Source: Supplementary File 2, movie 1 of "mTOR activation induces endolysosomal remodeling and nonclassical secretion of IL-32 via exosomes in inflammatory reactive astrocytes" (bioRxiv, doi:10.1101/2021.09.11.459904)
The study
The authors use astrocytes made from human induced pluripotent stem cells (iAstrocytes) to ask how inflammatory cytokines (IL-1α+TNF+C1q) affect the endolysosomal system, the cell's pool of endosomes, lysosomes and related vesicles.

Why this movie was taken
It looks directly at endolysosomal vesicles in living cells, alongside a flow-cytometry assay of LAMP1 at the cell surface. It is filmed by total internal reflection fluorescence (TIRF) microscopy, which favours signal near the plasma membrane at the coverslip. Red: LAMP1-mCherry, marking endolysosomal compartments (the methods name the FIRE-pHLy construct for TIRF). Green: LysoTracker Green, a dye that accumulates in acidic compartments. Overlap looks yellow. One merged panel; the printed clock runs from 0 to 107.16 s over 189 frames, about 0.57 s apart. The meaning of the white box, the scale bar length and whether this cell received cytokines or vehicle are not stated.

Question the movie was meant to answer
How do the position and the red and green signals of individual LAMP1-labelled vesicles behave over about two minutes?

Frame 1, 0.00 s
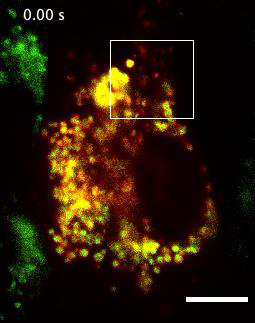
This astrocyte, made from iPSCs, keeps its degradative compartments as a pool of separate vesicles. LAMP1 spans their limiting membrane, and the V-ATPase pumps protons inward, which traps LysoTracker. In other cells, motors carry such vesicles along microtubules, and some dock at the plasma membrane and fuse in a calcium-dependent way, releasing their contents and delivering LAMP1 to the surface. The two signals could separate these steps: escape of acid or dye should dim LysoTracker first, while LAMP1-mCherry should persist or spread into the membrane. Loss of both together could also mean a vesicle moving away from the coverslip.

At the start, most of the LAMP1 pool is acidic, since the markers coincide in many round vesicles. They crowd on one side of a dark oval, probably the nucleus, and line its rim; seeing that outline suggests the illumination reaches beyond a thin membrane-proximal layer. A large, very bright cluster sits at one end of the cell, with a lone double-labelled vesicle beside it, inside the box. Fainter puncta with mostly LAMP1 nearby may be less acidic or out of focus. Neighbouring cells show only LysoTracker, so they probably lack the construct. One frame cannot show movement or fusion.

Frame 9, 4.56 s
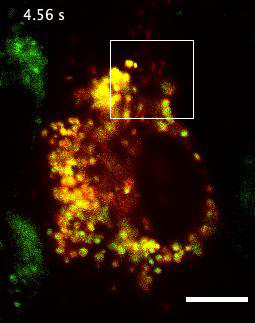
The astrocyte moves a few degradative vesicles in short runs while most of its pool jostles in place. One LAMP1-positive, LysoTracker-positive vesicle on the nuclear rim slides along it between about 0.6 and 2.3 s, covering roughly a fifth of the scale bar, then stalls. A directed run followed by a pause suggests motor-driven transport along a microtubule, with the motor then detaching or the vesicle becoming tethered; diffusion would be less likely to follow the rim this way.

Beside the lone bright vesicle in the box, a smaller acidic partner appears within 0.6 s, shifts around it, is hard to separate at 2.9 s, and lies next to it again by 4.6 s. This could be docking, a brief contact or budding; nothing shows that their contents mix. Its LysoTracker-rich look at 1.7 s may only reflect motion between channels.

The large cluster keeps both signals, with separate puncta now distinguishable along its inner edge. I see no clear loss of LysoTracker with LAMP1 retained, so no evidence of release yet.

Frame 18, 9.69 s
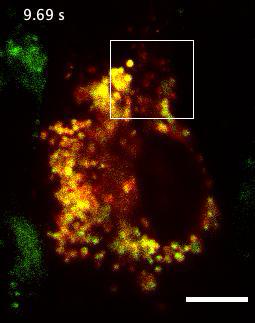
The astrocyte shuttles a small acidic vesicle from one bright compartment to another. The partner beside the lone vesicle in the box leaves it by about 5.7 s, moves stepwise toward the large cluster, reaches its edge near 8 s and cannot be picked out by 9.1 s. Their pairing was therefore a brief contact, leaving the lone vesicle with both LAMP1 and LysoTracker. The departure could be motor-driven, but the ending is ambiguous: the partner may have tethered to or fused with a cluster member, passed behind it, or left the illuminated layer.

A small vesicle also emerges from the crowded side toward the nucleus at about 8 s, then stays near that place, fitting the run-and-pause pattern.

On the nuclear rim, the stalled double-labelled vesicle starts along the rim again at 5.1 s, already dimmer in both markers, and by 5.7 s has lost most of both, leaving only faint LAMP1 a little farther along. Because it was moving as it dimmed, and no LAMP1 patch spread, travel out of the illuminated layer explains this better than fusion with the plasma membrane.

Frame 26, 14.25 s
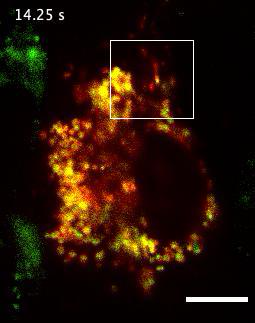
The astrocyte pulls its lone boxed vesicle toward the large cluster and extends a LAMP1-rich tubule nearby. The vesicle holds its place with both markers until about 12 s; at 12.5 s its LAMP1 signal lies nearer the cluster than its LysoTracker signal, and by 13.7 s it is gone from its site. A split lasting one sampled frame is best explained by fast movement between channel exposures, not by acid loss. Probably a motor carried it or a tether drew it in, and it joined the cluster, whose members now ring a LysoTracker-poorer centre. Fusion with the cluster or plasma membrane is not resolved.

Between the cluster and the vesicles beyond it, a thin LAMP1-positive rod appears by 11.4 s, about a quarter of the scale bar long. Because it stays put for nearly 3 s, it is more likely a membrane tubule than a smeared vesicle. LysoTracker then concentrates at its nucleus-facing end while the rest dims, perhaps because the tubule retracts or leaves focus.

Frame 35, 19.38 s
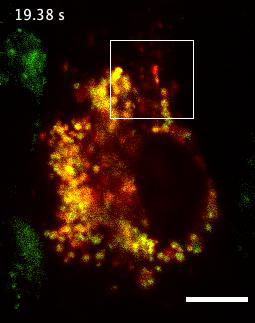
The astrocyte appears to move a LAMP1-rich, LysoTracker-poor carrier outward along the rod beside the cluster. The LAMP1 punctum just below the rod meets its nucleus-facing end by about 14.8 s, creeps along it, then moves faster after 17.7 s. By 19.4 s it sits at the far end, about a quarter of the scale bar from its start, trailing a fainter tail. The rod is still extended at 17.1 s, which weakens my earlier suggestion of retraction. It may be a membrane tubule or a track used by elongated carriers; kinesin pulling is plausible, but membrane redistributing within one tubule would look similar.

Because this carrier was already LysoTracker-poor, it shows no acid release. Reformation tubules in other cells can likewise carry LAMP1 with little acidity. The rod's LysoTracker spot fades, perhaps through a vesicle leaving.

Double-labelled vesicles nearer the nucleus form a longer file toward the rod, while the cluster rearranges locally and keeps both markers.

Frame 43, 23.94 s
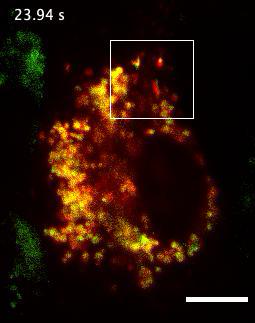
The astrocyte appears to pull one LAMP1-rich carrier into two parts, and the outer part gains and then partly loses LysoTracker while keeping its LAMP1. The head advances by roughly a tenth of the scale bar, while the tail becomes a rod that separates by about 22 s and shifts back toward the nucleus. Motors pulling on a thin membrane, followed by scission, could produce this, but two closely spaced carriers moving apart on one track would look similar.

LysoTracker rises about fourfold in the head between 19.4 and 20.5 s, probably because a small acidic vesicle or lumen slid into it, since pumping would be quick at that rate. It then halves by 23.9 s with LAMP1 almost unchanged. Bleaching is far too slow to explain that, so acid or dye may be escaping, although departure of a small acidic vesicle would look the same. LAMP1 stays compact, so nothing shows full fusion.

Just beyond the large cluster, a punctum appears near 22.2 s, first mostly with LAMP1 and soon with both markers; movement between channels explains that lag. The file of acidic vesicles near the nucleus shortens into a looser group.

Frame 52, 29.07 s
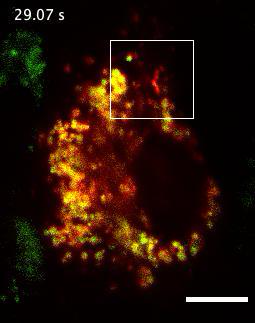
The astrocyte appears to send an acidic vesicle out of its large cluster, then reverse the LAMP1-rich carrier beside it. A double-labelled vesicle emerges at the cluster's outer edge by 25.1 s, separates by 25.7 s and then pauses until 28.5 s, which fits a short outward motor run followed by tethering. The punctum already beyond the cluster disappears by 26.2 s; it may have joined this vesicle or left the illuminated layer. At 29.1 s the paused vesicle's LysoTracker spot is smaller and shifted, with weak LAMP1 beside it, probably from renewed movement between channels.

The carrier's outer head holds its place and its LAMP1 until 27.4 s, but its LysoTracker has fallen to about a third of the 21 s peak by 25.7 s. A transient pore to the outside could let acid escape and spare LAMP1; reversible fusion is recorded in rat astrocytes [PMC7391398]. Nothing here marks a pore, and loss of a small acidic vesicle is as likely.

A curved LAMP1 strand then appears nearer the rod and nearly meets it by 29.1 s. This return rules out the head having merged fully with the surface and weakens my scission interpretation: either a thin membrane link persisted, or separate carriers reversed along a shared track.

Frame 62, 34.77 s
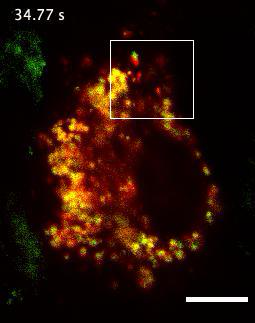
The astrocyte moves its outlying acidic vesicle farther from the large cluster, then probably starts to recall it. The vesicle regains both markers by 30.2 s, confirming that its LysoTracker-dominated look at 29.1 s was not acid release. It then holds still until at least 33.6 s. At 34.8 s its LAMP1 signal lies nearer the cluster than its LysoTracker signal, the same split seen just before the earlier boxed vesicle left its site; inward motion between exposures explains it best, though a LAMP1-rich tubule or an abutting carrier is possible.

The outer head and rod coalesce by 30.2 s into one carrier, and LysoTracker reappears at its outer end, peaking at 30.8 s and halving by 31.4 s while LAMP1 drops far less. Such fast gain and loss suggest an acidic vesicle passing along or merging briefly with the carrier, which weakens lasting acid release as the reason for the head's earlier dimming. By 34.8 s only a small LAMP1 punctum remains slightly nearer the nucleus: retraction, departure or loss of focus. Small LAMP1-rich puncta gather beside the cluster, source unresolved.

On the nuclear rim opposite the main pool, a double-labelled vesicle appears around 33 s and creeps along it, consistent with transport around the nucleus.

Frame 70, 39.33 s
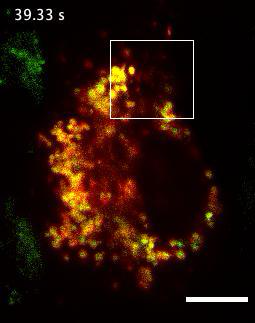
The astrocyte recalls its outlying acidic vesicle, supporting my reading that the split signals at 34.8 s marked the start of inward movement. It covers roughly a quarter of the scale bar by 36.5 s, with LAMP1 still leading at 35.3 s, then halts just short of the large cluster. There its two markers coincide again in a compact, bright spot, so it kept its acid and membrane together. A quick run and abrupt stop suggest dynein-driven transport followed by tethering or a motor stall; a persistent gap shows that it has not joined the cluster.

A LAMP1-rich, LysoTracker-poor carrier meanwhile travels the other way, advancing in steps to beyond the box by 38.8 s, probably pulled by kinesin. The carrier remnant nearer the nucleus disappears by 35.3 s, but I cannot link the two. The LAMP1-rich puncta beside the cluster also fade, perhaps leaving focus. Cluster members become easier to distinguish as they rearrange, still double-labelled, and nothing indicates exocytosis.

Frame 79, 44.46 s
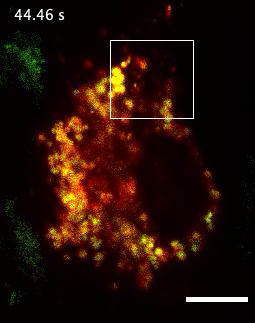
The astrocyte exchanges vesicles at the large cluster, drawing one in while another leaves. The recalled vesicle closes its gap, creeps along the cluster's edge and can no longer be separated by 44.5 s; tethering, fusion or overlap remain possible. A second double-labelled vesicle buds or detaches from the outer end by 41.0 s, stands clear by 42.2 s and then pauses, later with a short tail pointing outward. Both are visible together at 41.0 s, so this is not simply one vesicle reversing, though their identities could swap in the brief step before. A thin LAMP1 strand occupied the exit route just beforehand, perhaps a tubule or a carrier on the same microtubule.

Nearby, a LAMP1-rich carrier drifts outward from about 41 s and shows some LysoTracker by 44.5 s. The carrier beyond the box advances over a third of the scale bar by 42.8 s, then slips partly back, consistent with kinesin-driven travel giving way to dynein. The departing vesicle keeps both markers, so I see no release.

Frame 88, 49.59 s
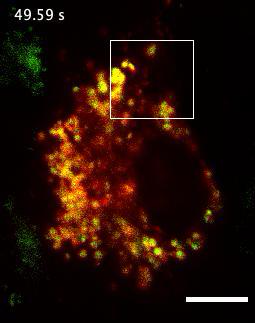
The astrocyte rearranges its outlying vesicles, leaving one pair of acidic compartments tethered near the large cluster and sending another farther out. The LAMP1-rich carrier acquires a clear LysoTracker spot by 45.6 s, while LAMP1 puncta span the gap between it and the vesicle that recently left the cluster. The carrier then steps outward by about a fifth of the scale bar by 49.0 s, fading and spreading in both markers on the way and sharpening again by 49.6 s. Its position is continuous from sample to sample, so this is one carrier moving outward, probably pulled by kinesin, with its dimming most likely a change of depth.

As it goes, the vesicle near the cluster gains a close, double-labelled partner by 47.3 to 47.9 s. One of the bridging puncta probably became that partner, though a piece left behind by the carrier would look similar. The pair stays resolvable, so fusion is not shown.

The carrier beyond the box resumes its outward run and reaches the edge of the field, so its backward slip was temporary. A vesicle below the cluster briefly shows split markers at 46.7 s, then regains both but dimmer, favouring movement or focus change over acid release.

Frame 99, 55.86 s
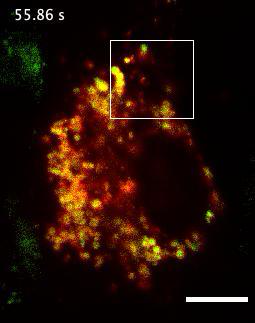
The astrocyte sends its outer acidic carrier to the border of the box, parks it just beyond, and starts to bring it back while reshaping the large cluster behind it. The double-labelled carrier pauses until about 50.7 s and runs outward to the border by 52.4 s, probably through kinesin-driven travel. From 53.0 to 54.7 s it stays almost still there but dimmer in both markers. It brightens again at 55.3 s and is back inside the box at 55.9 s, with LAMP1 ahead of LysoTracker toward the nucleus. A dim pause followed by recovery of LysoTracker fits a change of depth better than acid loss, and the split fits renewed movement.

The tethered pair contracts into one compact, bright double-labelled spot with a short tail by 54.7 s, which stays in place at 55.9 s; whether its members merged or overlap is not resolved.

The large cluster's members rearrange from a rounded clump into a curved file whose outer end looks LysoTracker-rich. They may be sliding along a shared track or simply repacking; tubulation is not resolved. I see no LAMP1 spread, so no evidence of exocytosis.

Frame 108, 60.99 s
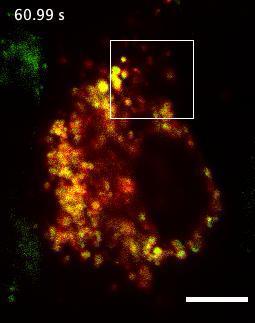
The astrocyte brings its outermost acidic vesicle back toward the nucleus while another separates from the large cluster. The returning carrier moves inward by 57.0 s with LAMP1 still ahead, passes the compact spot and covers roughly two-fifths of the scale bar by 59.3 s, consistent with dynein-driven transport. It becomes diffuse on the way, and LysoTracker there falls to about a third between 55.9 and 59.3 s while local LAMP1 hardly changes, though stationary LAMP1 puncta overlap it. At 59.8 s a compact spot with both markers reappears at that place; by 60.4 s LysoTracker is nearly gone and only faint LAMP1 remains. Acid or dye loss is possible, but the brief return of LysoTracker, followed by a fall in both markers without a spreading patch, fits a change of depth at least as well.

The cluster's curved file straightens, then compacts. A double-labelled member bulges from its side by 59.3 s and stands almost clear by 61.0 s, probably an existing vesicle untethering, though budding is possible. The compact spot beyond it stays tethered; its LysoTracker dips at 60.4 s and recovers within 0.6 s, arguing against release.

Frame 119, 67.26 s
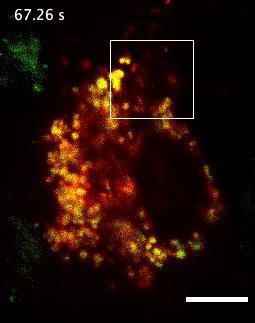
The astrocyte releases the side vesicle from its large cluster and delivers it to the compact acidic spot beyond, supporting untethering of a pre-existing vesicle over membrane budding. The vesicle is already on its way at 62.1 s, shows LAMP1 ahead of LysoTracker in transit, and abuts the spot by 63.3 s after travelling roughly a fifth of the scale bar. A short motor-driven run ending in tethering would fit. The two stay resolvable as a double-labelled pair through 67.3 s, so this shows contact, not fusion. The cluster's outer member then shifts sideways from about 65 s, compacting the file again.

Farther out, LAMP1-rich, LysoTracker-poor puncta line up toward the field edge, probably marking a shared track or a thin process.

On the nuclear rim opposite the main pool, a LysoTracker-rich spot fades by about 65 s while LAMP1 remains nearby. Acid loss is possible, but the vesicle may have left focus or been replaced by a neighbour; no LAMP1 spread suggests exocytosis.

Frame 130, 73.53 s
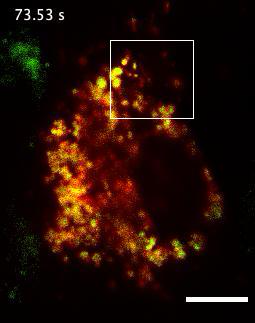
The astrocyte breaks up the pair beyond its large cluster and brings small acidic vesicles into the zone beside it. The pair's outer partner dims after about 69 s and keeps more LAMP1 than LysoTracker, while the inner one stays bright. By 73.5 s only a LAMP1-rich remnant lies beside it. Acid or dye loss is possible, but LAMP1 also weakens without spreading, so departure or a change of depth fits better. A carrier with some LysoTracker appears beyond the box by 70.7 s and moves outward by about a fifth of the scale bar, probably kinesin-driven; I cannot link it to the partner.

LAMP1-rich puncta beside the cluster sharpen from about 70.7 s, and by 73.5 s two small LysoTracker-bright puncta lie there. New acidic vesicles probably arrived; acidification in place is possible but would be quick.

The cluster resolves into two rounded, double-labelled members, so at least these remain distinct compartments. On the nuclear rim opposite the main pool, LysoTracker becomes clearer again, weakening acid loss as the explanation for the earlier fading there.

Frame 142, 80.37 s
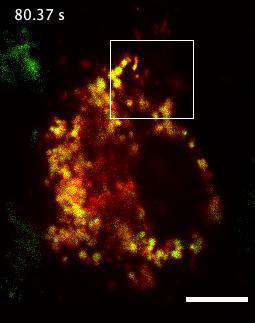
The astrocyte turns over the small acidic carriers beside its large cluster and moves others along the nuclear rim. The two LysoTracker-bright puncta become one elongated punctum at 74.7 s and are gone by 75.8 s, so the earlier arrival was brief. Only faint LAMP1 persists until a LAMP1-rich rod appears at 79.2 s. By 80.4 s LysoTracker is concentrated at the rod's nucleus-facing end, having been near its outer end one sampled frame earlier. Such a quick switch suggests carriers moving between exposures along a shared track more than a pH change, although a tubule with an acidic vesicle at its base would look similar.

The compact spot beyond the cluster shifts inward until it abuts it at about 77 s, then extends outward again, so this contact did not end in demonstrable fusion.

On the rim opposite the main pool, a double-labelled vesicle creeps about a fifth of the scale bar, then stalls near 78 s, with smaller acidic vesicles appearing ahead of it. Near the field edge, a LAMP1-rich punctum drifts inward, perhaps dynein-driven. I see no clear release.

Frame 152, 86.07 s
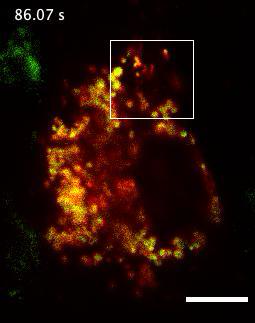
The astrocyte's compact acidic spot beyond the large cluster fades while a LAMP1-rich carrier comes inward from the cell edge. The spot, tethered in place for some 25 s, shrinks from about 82 s, looks like two smaller puncta at 83.2 s, and is only a dim remnant by 84.9 s. LysoTracker and LAMP1 decline together over a few seconds without a spreading LAMP1 patch, and the remnant stays at the same place, so dispersal or movement out of the illuminated layer fits better than full exocytosis. The cluster's two main members stay bright and acidic.

The incoming carrier covers about a third of the scale bar, fastest between 82.1 and 83.2 s, then nearly stalls inside the box. This extends the inward drift noted earlier and fits a dynein-driven run ending in tethering. It brightens on arrival, probably by coming into focus. It is LAMP1-rich but not without acid: a LysoTracker spot, nearly half as bright as its LAMP1, persists from 83.8 to 86.1 s.

The rod lengthens, compacts around LysoTracker at 84.4 s, then becomes angled by 86.1 s with LAMP1 puncta beside it, favouring rearranging carriers or a flexible tubule over stable acidification. The rim vesicle also dims in both markers.

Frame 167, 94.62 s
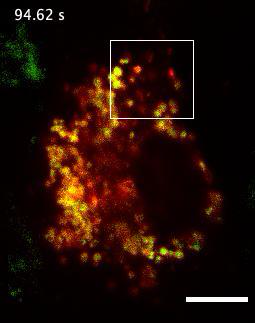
The astrocyte brings its LAMP1-rich carrier farther in from the cell edge, so the near-stall at 86.1 s was only a pause. The carrier covers about another third of the scale bar by 88.9 s, then holds still through 94.6 s, repeating the run-and-pause pattern expected of dynein transport followed by tethering. During this run its LysoTracker spot falls to about a fifth and does not return at rest, while LAMP1 is as bright and compact as before. Bleaching and movement between channels cannot account for a loss that outlasts the run. Acid or dye may have escaped, or a small acidic vesicle trailing it may have been left behind; nothing shows contact with the surface. A dim double-labelled vesicle becomes clear just inward by 91.8 s, probably a neighbour coming into focus.

The compact spot near the large cluster regains both markers in place from 88.4 s, so its earlier dimming was not full exocytosis; depth is the likelier cause. At 93.5 s it looks LAMP1-rich, then LysoTracker-rich and elongated at 94.6 s, fitting movement or overlapping vesicles.

The angled rod beside the cluster compacts into a stationary round punctum, so any tubule there was transient. The cluster remains brightly double-labelled.

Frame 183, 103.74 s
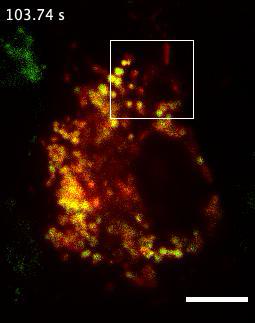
The astrocyte moves its resting LAMP1-rich carrier inward again while another, rod-shaped LAMP1-rich carrier comes in from the cell edge. The resting carrier stays put until about 101.5 s, then shifts toward the nucleus by roughly a fifth of the scale bar by 102.6 s, dimming as it goes; by 103.7 s only a faint punctum remains there. A renewed dynein-driven run followed by loss of focus would fit, though the faint punctum could also be the dim neighbour.

The second carrier is already elongated when it becomes traceable near the field edge at about 97.5 s. It reaches the border of the box near 100.3 s and by 103.7 s lies inside, about a third of the scale bar long, having travelled well over half a scale bar. Keeping this shape for some 6 s makes it a tubule or elongated carrier rather than a vesicle smeared by motion.

Beside the large cluster, the punctum left by the earlier rod keeps LysoTracker until about 97.5 s, then fades to weak LAMP1; acid loss and departure from focus both fit. Nearer the nucleus, a double-labelled vesicle emerges from 97.5 s beside an existing one and stays resolvable. The cluster's outer vesicle regains both markers, supporting movement over acid release.

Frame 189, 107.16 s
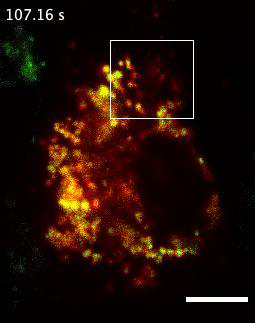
The astrocyte brings a small vesicle up to its large cluster while the LAMP1-rich rod near the cell edge creeps inward and vanishes. The rod keeps its length until 106.0 s while shifting inward by roughly a seventh of the scale bar, as expected for a tubule or elongated carrier drawn slowly along a track. By 106.6 s it is shorter, tilted and farther inward, and by 107.2 s only faint LAMP1 remains. A dynein-driven run or tubule retraction, followed by departure from focus, would fit; there was no LysoTracker to lose.

On the cluster's other flank, a faint LAMP1-rich structure creeps in by about a sixth of the scale bar and becomes a compact, double-labelled punctum touching it. Since LAMP1 also brightens, coming into focus explains this better than acidification. Contact is visible; fusion is not.

The movie ends with most of the pool still acidic and clustered, its outlying vesicles running and pausing, and no unambiguous exocytosis.

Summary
This astrocyte holds most of its LAMP1-positive compartments in an acidic pool beside the nucleus, while a minority travels between a large outer cluster and the cell edge. Vesicles ran, paused and reversed, as expected if kinesin and dynein carry them along microtubules, though neither motors nor tracks are labelled. A small acidic vesicle moved from the boxed vesicle to the cluster by about 8 s, and the boxed vesicle left its site by 13.7 s. One double-labelled vesicle left the cluster at 25 s and was recalled from 35 s; another departed at 41–42 s. An acidic carrier ran outward (46–52 s), paused dimly and came back (55–60 s). A side vesicle reached a tethered acidic spot at 62–63 s; that spot dimmed at 82–85 s and recovered in place from 88 s. The cluster, initially one bright mass, resolved into separate members. Most of the pool was still acidic at 107 s.

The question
The movie answers this partly. Most vesicles jostle in place while some make short directed runs (34.8–36.5, 62.1–63.3 and 86.1–88.9 s). Most keep LAMP1 and LysoTracker together. Brief splits accompanied movement, and in the clearest runs, inward or outward, LAMP1 lay ahead along the path, as expected if it is recorded after LysoTracker. Several dimmings hit both markers and some reversed, pointing to depth. A few carriers did lose LysoTracker while LAMP1 stayed compact. I saw no LAMP1 spread into the membrane and no unambiguous exocytosis; a fast, faint or transient opening could be missed. Over the movie LysoTracker fell by nearly half in this cell, and more in neighbours, against about a sixth for LAMP1, so bleaching is likely. Cytokine effects cannot be judged from one cell of unstated treatment.

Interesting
First, two LAMP1-rich carriers lost LysoTracker selectively: one to about a third (21–25.7 s), at the site arrowed in the close-up excerpt of this movie, and one to about a fifth (86–90 s). Escape of acid through a transient pore is possible; reversible fusion occurs in rat astrocytes [PMC7391398]. LysoTracker reappeared in the first carrier at 30.8 s, so passing acidic vesicles are as likely. Confidence is moderate for the signal change, low for release. A surface-exposed pHluorin with simultaneous two-channel TIRF would test it.

Second, LAMP1-rich rods appeared beside the cluster (11–24, 79–86 s) and travelled in from the edge (97–106 s). They may be tubules that redistribute membrane, or files of carriers on one track. Confidence is low to moderate. Faster imaging with labelled microtubules and motor inhibition would separate these.

Third, the cluster repeatedly exchanged vesicles, and some contacts lasted seconds without demonstrable fusion (49, 63–67 s). It may be a tethering hub. Confidence is high for contact, low for function. Two differently coloured dextran loads would reveal content mixing.

